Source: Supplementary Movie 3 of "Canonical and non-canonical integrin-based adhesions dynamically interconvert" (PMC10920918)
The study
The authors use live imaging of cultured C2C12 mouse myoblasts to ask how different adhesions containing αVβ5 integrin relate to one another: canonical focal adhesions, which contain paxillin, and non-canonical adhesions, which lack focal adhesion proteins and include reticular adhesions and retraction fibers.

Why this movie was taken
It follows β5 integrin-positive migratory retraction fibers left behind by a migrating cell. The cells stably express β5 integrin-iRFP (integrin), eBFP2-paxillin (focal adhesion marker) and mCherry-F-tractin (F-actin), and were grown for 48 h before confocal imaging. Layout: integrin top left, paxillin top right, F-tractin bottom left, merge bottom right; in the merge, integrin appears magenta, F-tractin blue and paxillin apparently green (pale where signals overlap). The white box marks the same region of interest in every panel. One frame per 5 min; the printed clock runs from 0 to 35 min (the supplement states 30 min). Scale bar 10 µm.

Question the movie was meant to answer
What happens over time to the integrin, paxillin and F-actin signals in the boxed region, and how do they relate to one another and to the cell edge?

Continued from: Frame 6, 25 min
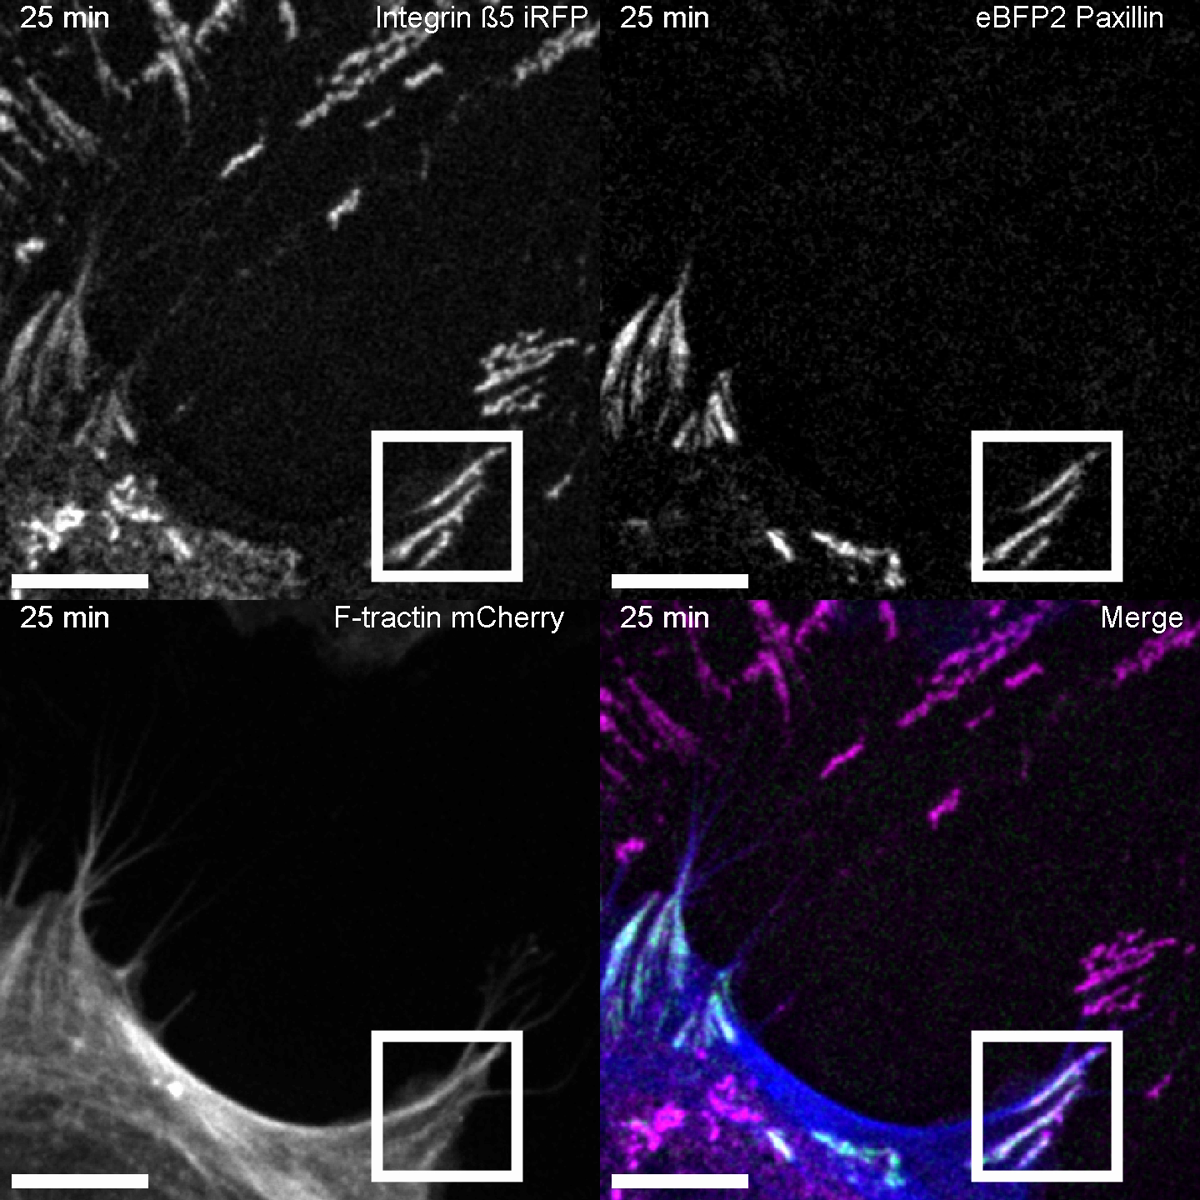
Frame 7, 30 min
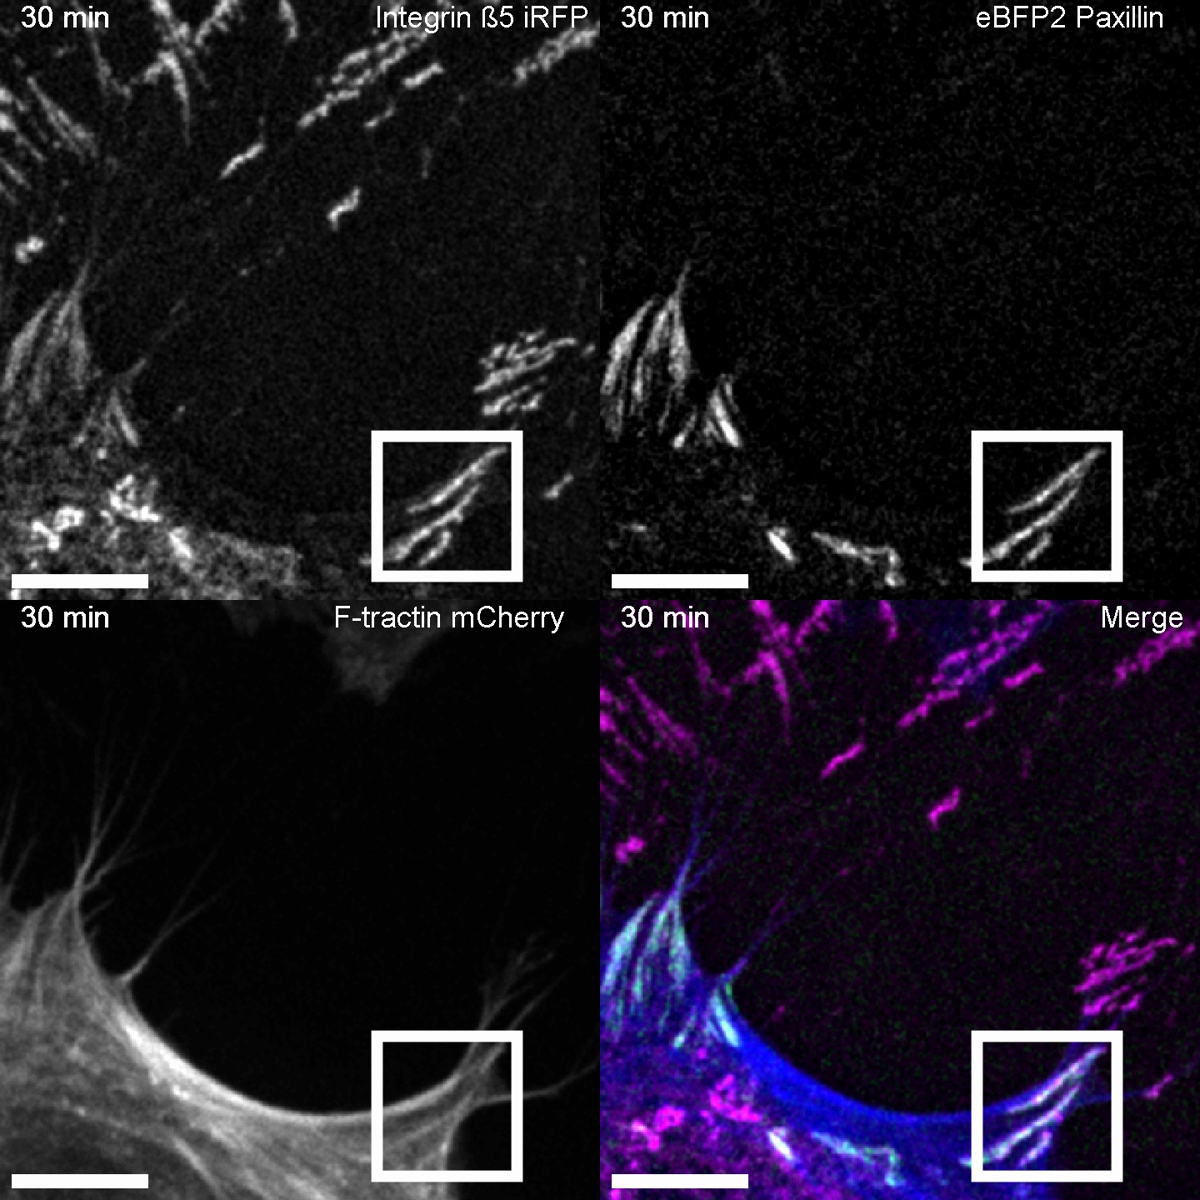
The boxed integrin now anchors a corner of the cell, and its conversion is nearing completion. Paxillin has continued onto the tip of the line nearest the concave border, covering most of the part that was half bare five minutes ago. It has also lengthened by about 1 µm on the cell-facing side, over integrin that has been added there. The adhesions are therefore lasting and still growing, rather than a passing effect of protrusion. The concave F-tractin cable enters the box as a more continuous band, while the cell's opposite border beside the adhesions has become sharper and inwardly curved. Actin cables converging on a corner like this suggest contractile loading, though force remains unmeasured.

A single F-tractin strand running to the small integrin streak beyond the box has brightened two- to threefold, and faint paxillin is now detectable on that streak, before any sheet has covered it. The cluster beside the box remains paxillin-negative despite the strands persisting there. Farther away, an F-tractin-containing sheet, probably from another cell, has extended over part of another group of integrin streaks, which shows no detectable paxillin. A broad protrusion is thus not sufficient by itself: recruitment may need more time, stronger actin coupling, membrane continuity between that cell and the integrin, or more labelled paxillin than that cell may contain.

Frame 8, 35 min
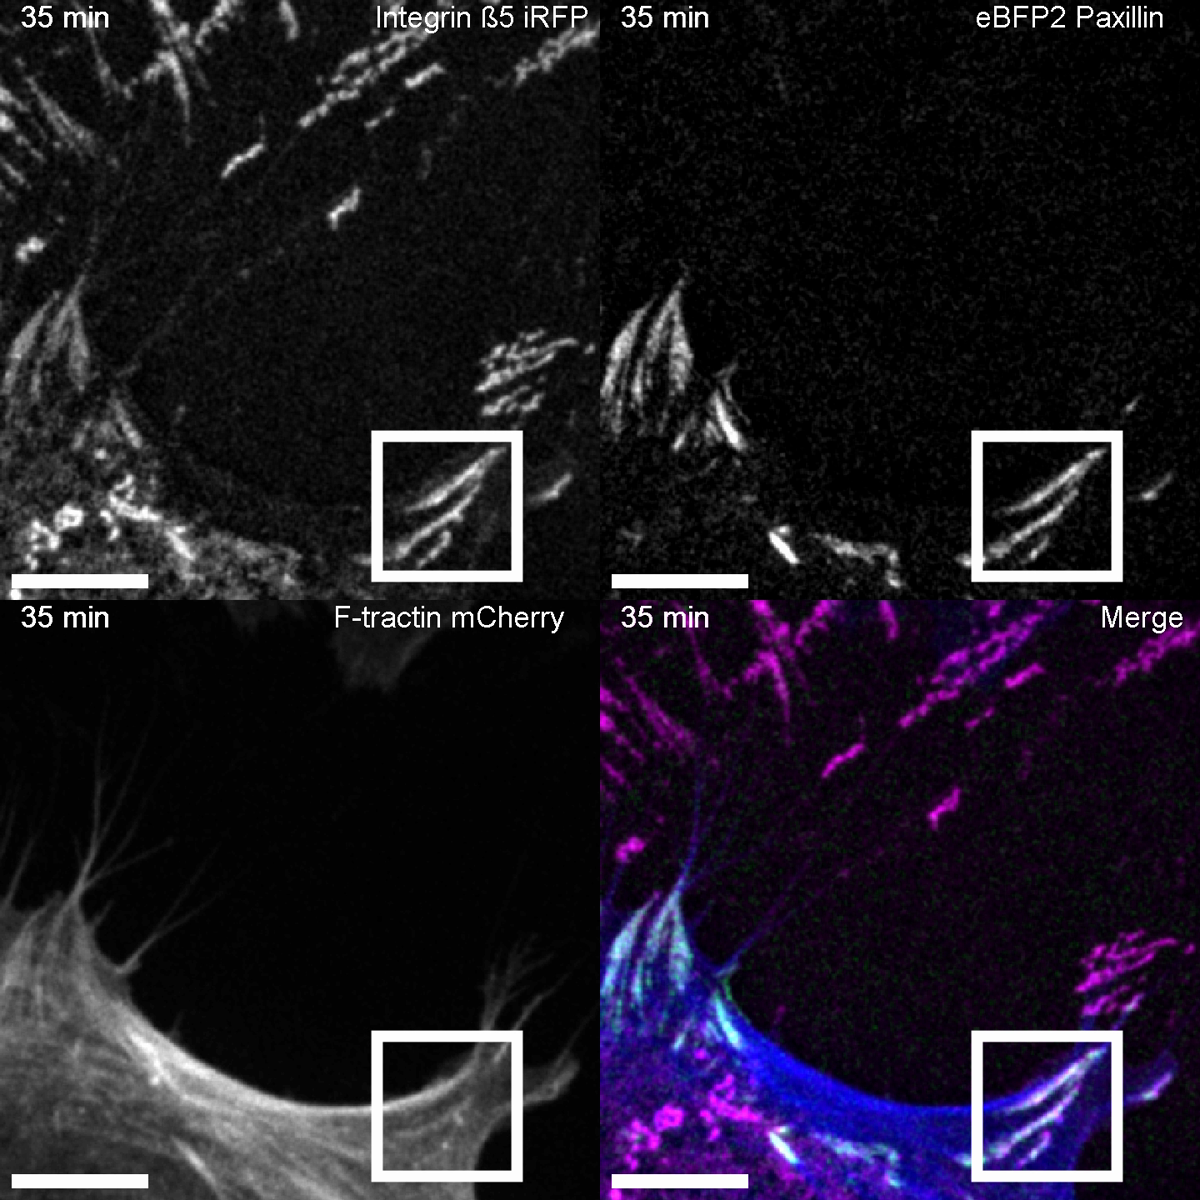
The cell now repeats the conversion at a second site, on the small integrin streak just beyond the box. A thin F-tractin strand has touched this streak since about 20 min, and paxillin was faint there five minutes ago, when the strand had brightened. A broader, round-ended protrusion, probably a lamellipodium, now covers the streak, and paxillin lies brightly along it. The integrin was there beforehand and stays in place, though it is brighter and slightly longer on its cell-facing side, so some new integrin may be joining. Strand first, then faint paxillin, then sheet and strong paxillin, matches the sequence in the box, where the integrin–paxillin lines persist and have become wider.

A compact, clearly detectable paxillin spot also appears on one integrin piece at the near edge of the neighbouring cluster. It lies on a single F-tractin strand that thickened over the last ten minutes, with no sheet over it. A strand can therefore be enough when it carries more actin, while the finer branching strands over the rest of the cluster still bring no detectable paxillin. Streaks without this cell's actin remain paxillin-negative, as do those under the distant sheet, although that cell may express little labelled paxillin. Retraction-fiber integrin thus appears to serve as a ready template for focal adhesions when the cell returns.

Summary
C2C12 myoblasts grip their substrate through αVβ5 integrin, which can sit in paxillin-containing focal adhesions coupled to actin or in structures lacking this machinery. At 0–5 min, the boxed integrin streaks lie outside the cell, without detectable paxillin and with at most a faint actin strand. They are probably remnants of an earlier retraction, which the movie does not show. At 10 min, brighter actin strands from the nearest corner enter the box and a barely detectable paxillin streak appears along one of them. At 15 min, a broad protrusion covers the cell-facing part and paxillin becomes distinct there. By 20 min paxillin covers most of the integrin lines, and from 20 to 35 min it creeps onto their outer tip while the border's actin cable joining them strengthens. At 30–35 min the converted lines persist at a new cell corner, and a small streak beyond the box gains paxillin, first faintly under a strand, then strongly under a protrusion. The returning cell thus appears to reuse deposited integrin as a template for focal adhesions, and probably adds integrin to it; talin is the likely link but is not labelled.

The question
Boxed integrin persists in place throughout; from 20 min its lines become wider and less beaded, and the one nearest the border lengthens by about 2 µm toward the cell. Paxillin is undetectable at 0 and 5 min, barely visible at 10, distinct at 15, on most lines at 20, on half of the outermost tip at 25 and nearly all of it by 35. F-actin arrives first as strands, then as a sheet, then as a cable, as the cell edge moves from outside the box into and past it. Paxillin therefore joins pre-existing integrin as the cell returns. The movie answers the sequence clearly, best at 0, 10, 15, 20 and 35 min, but the mechanism only partly. Five-minute sampling cannot order the first paxillin against the brightening of the strands, and neither force nor causality is tested.

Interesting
First, actin proximity alone seems insufficient, yet a broad sheet is not required. Reticular-looking integrin under the cell stays largely paxillin-negative, as do streaks under a distant sheet and most of the cluster touched by fine strands, whereas single strands that thicken bring paxillin. Tension, membrane continuity or clathrin adaptors may decide; in other cells, raising contractility shifts β5 from clathrin lattices into focal adhesions, and its tail binds the adaptors ARH and Numb more strongly than talin (PMC9234671). I am moderately sure, though the distant cell may express little labelled paxillin. Myosin inhibition, a membrane marker and clathrin imaging would test this.

Second, paxillin in the older corner adhesions nearest the box falls by about a third after 15 min, while the boxed lines strengthen. Adhesions at the far corner keep most of theirs, so bleaching alone does not explain it. Anchorage may be transferring outward, unloading the old site as the border moves past it. My confidence is moderate, since local focus could contribute. Traction microscopy with paxillin quantification would test it.

Third, the integrin lines widen and fill in their gaps as the cell covers them, and the small streak does the same at 35 min, while most uncovered integrin does not change. Converted sites probably gain new integrin, although membrane lying over them must add some signal. Confidence is low to moderate at this resolution. Photoconverting the deposited integrin would separate old from new molecules, and photobleaching would measure exchange.

